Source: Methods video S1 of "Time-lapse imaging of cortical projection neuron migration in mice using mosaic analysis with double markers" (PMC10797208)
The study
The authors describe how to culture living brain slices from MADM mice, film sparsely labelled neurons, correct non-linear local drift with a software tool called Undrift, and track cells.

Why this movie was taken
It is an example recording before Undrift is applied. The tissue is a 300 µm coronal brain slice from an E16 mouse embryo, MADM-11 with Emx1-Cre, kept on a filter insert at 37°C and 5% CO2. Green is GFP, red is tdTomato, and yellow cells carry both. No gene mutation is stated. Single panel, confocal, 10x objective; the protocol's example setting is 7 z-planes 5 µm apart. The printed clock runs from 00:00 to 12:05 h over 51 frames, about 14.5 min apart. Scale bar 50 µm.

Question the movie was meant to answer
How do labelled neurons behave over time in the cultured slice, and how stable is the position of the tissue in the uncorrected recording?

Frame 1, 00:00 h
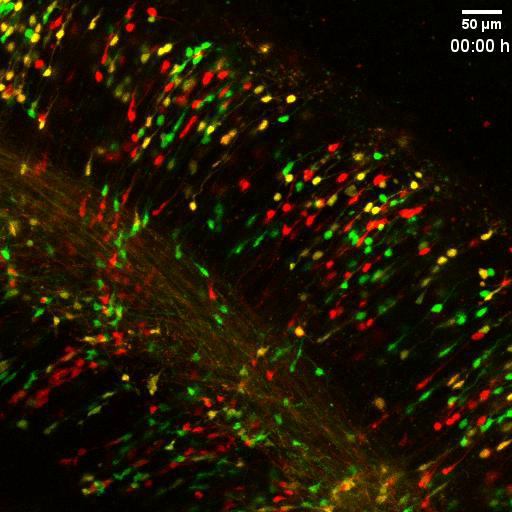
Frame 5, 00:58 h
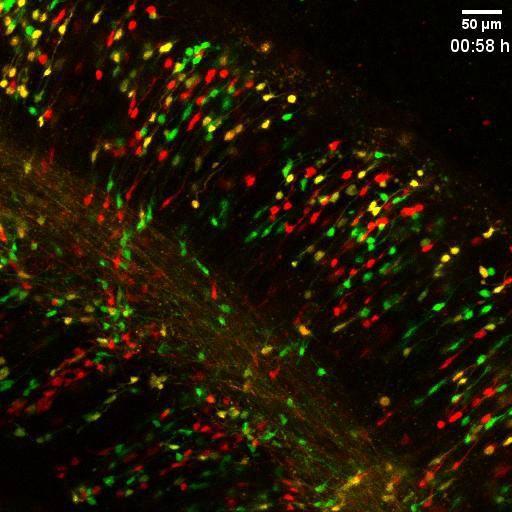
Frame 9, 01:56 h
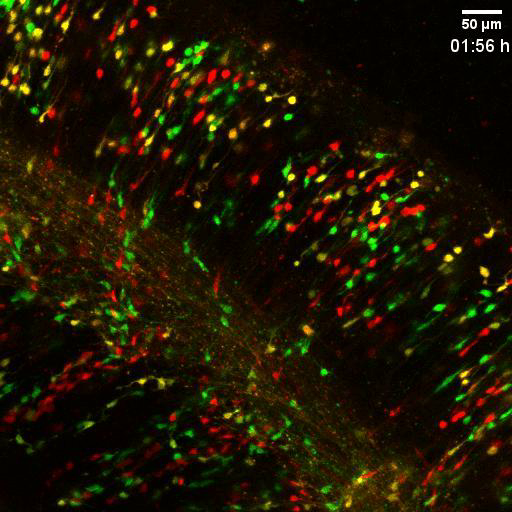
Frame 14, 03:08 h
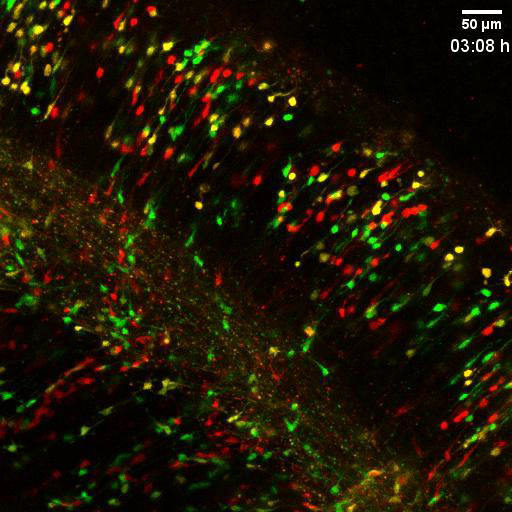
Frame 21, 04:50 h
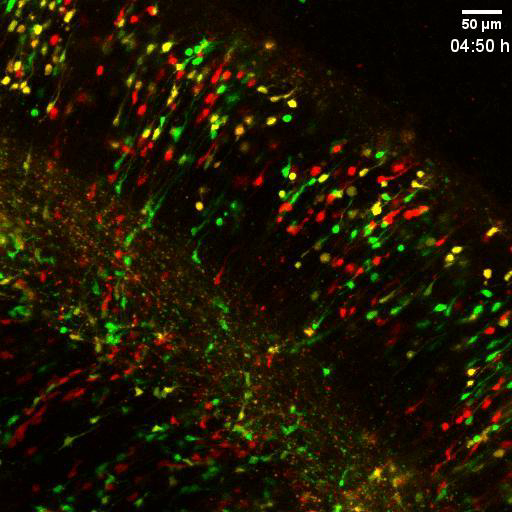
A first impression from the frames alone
Intermediate-zone axons bead nearly synchronously along the tract while nearby somata stay intact. Seen: smooth parallel strands at 00:00 carry scattered puncta by 00:58 and are mostly punctate by 02:25-02:54, with no obvious front moving from one end. Locomoting neurons in the same tissue keep their shape and keep crossing the tract. Puncta remain for hours afterwards. Known: severed or stressed axons can bead, then fragment. Inference: slicing cut many corticofugal or callosal axons and they fail together, so neurons later in the film migrate through a damaged tract. The persistence of puncta suggests slow clearance. Depth drift remains a rival explanation, because thin fibres are more sensitive to it than somata.

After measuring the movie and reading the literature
Axon bundle breaks into beads as neurons migrate
In one cultured slice of embryonic mouse brain, a bundle of smooth nerve fibres became mostly beaded within about three hours, while tracked cell bodies in it stayed sharp and some kept moving outward.

What cannot be tested comes first. No uncut tissue, z-stack, membrane label or slicing time is available, so the cause of the change remains an inference. The main result comes from one slice.

The change itself is well supported. The intermediate zone starts as a ribbon of smooth parallel fibres and within about three hours is mostly dots. Fibre texture falls by roughly half in each colour, puncta double, and total label drops only 4-14%. Of 100 strands chosen automatically at the start, 57 became clearly more uneven and 22 became smoother. Among strands chosen late, only 20 of 100 became more uneven. Quarters along the tract change at similar times, but intervals are wide, so 'nearly synchronous' applies to the population, not to single axons.

Depth drift is the main optical worry. The tissue slides 9-11 pixels over the same hours, nearby radial fibres also change transiently, and early frames correlate less well even in the cortical plate. Yet 40 cell bodies tracked in the tract kept their sharpness, blurring does not create dots, and new dots lie on earlier strands.

Replication is limited. In an independent E16 MADM-5 recording, 8 automatic detections of elongated objects included 4 that rounded into spherules; 3 disappeared at the frame corner and 1 stayed elongated. Smooth axons grew past the spherules. An E14 recording shows a modest, reversible rise in dots without clear fibre loss. Video S2 appears to be the same slice as S1.

Some neurons in the tract kept moving: 23 of 157 tracks advanced at least 20 µm toward the surface after beading, and median speed shows no sustained fall. Full crossings were not counted, and double-labelled cells may be counted twice. Red soma area dipped by 25% at mid-film, so 'intact' rests on sharpness and appearance.

Cutting during slicing is the best cause. Short severed adult cortical axons begin fragmenting after about 1.7 h, doubly cut ones after about 0.6 h. Mechanical or other culture stress can also bead axons. 'Slow clearance' is not established, because matching of single dots nears chance within hours.

Both source figures are schematics. The text mentions fragmented processes in dying cells and tissue disintegration beyond 12 h, not this early event. It is a known process in a setting not found described in the open papers searched.

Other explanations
1. Depth drift (about 11%). For: concurrent 9-11 px drift, lower early correlation and transient changes in radial-fibre boxes, no z-stack. Against: 40 tracked tract somata stay sharp (but only cells that stayed trackable), cortical-plate sharpness is flat, puncta lie on earlier strands, and mmc4 objects round while other processes stay in focus.
2. Culture stress (mechanical, osmotic, hypoxic, temperature) beading uncut axons (about 22%). For: rapid, partly reversible varicosities are known; no front. Against: fibre texture does not recover in 12 h. Not separable from cutting here.
3. Phototoxicity (about 5%). For: starts with imaging. Against: axons grow and cells move under the same light.
4. Blur, bleaching, noise or compression (about 4%). Blur and dimming fail to reproduce it; strong noise partly does, but puncta recur at the next frame far above chance (0.59-0.66 against 0.11).
5. Transport packets, growth cones or boutons (about 3%). Against: strands lose continuity.

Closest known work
Nearest: PMC7677840 (opened). Same: short severed cortical axons fragment after about 1.7 h, doubly cut ones after about 0.6 h; in spinal axons cytosolic label fragments before membrane. Differs: adult mouse in vivo, laser cuts. Left as new: the setting only, a whole labelled embryonic tract during a migration assay.
- PMC5109185 (opened): fragmentation and bulbs within hours of axotomy; rat optic nerve and cultured neurons.
- PMC549193 (opened): asynchronous waves after about 36-44 h in peripheral nerve; differs in timing. A fast wave would be unresolved here.
- PMC7886671 (opened): rapid, partly reversible varicosities from mechanical stress; not embryonic slices.
- PMC4916329 (opened): axonal swelling in slices after evoked firing.
- PMC3780720 and PMC6844266: search summaries only, not opened.
No retrieved paper describes this in embryonic slices; the search covers only open titles and abstracts.

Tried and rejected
Segment-wise sigmoid fits were too noisy, so bootstrapped half-rise times were used. Single-puncta persistence beyond about 5 h was not supported. E14: puncta rose from 15 to 24 (red) and 12 to 17 (green) by frame 11 and fell back by about frame 60, without clear coherence loss. Migration speed: median net speed in the tract was 2.9 µm/h before beading and 2.6-3.3 (red) or 2.4-2.9 (green) after it, with green 1.7 in frames 7-13. No sustained slowing is seen, but tracks are automatic, windows differ in length and cells are not matched. The earlier mmc4 measurement used two strands chosen by eye and was replaced by automatic selection.

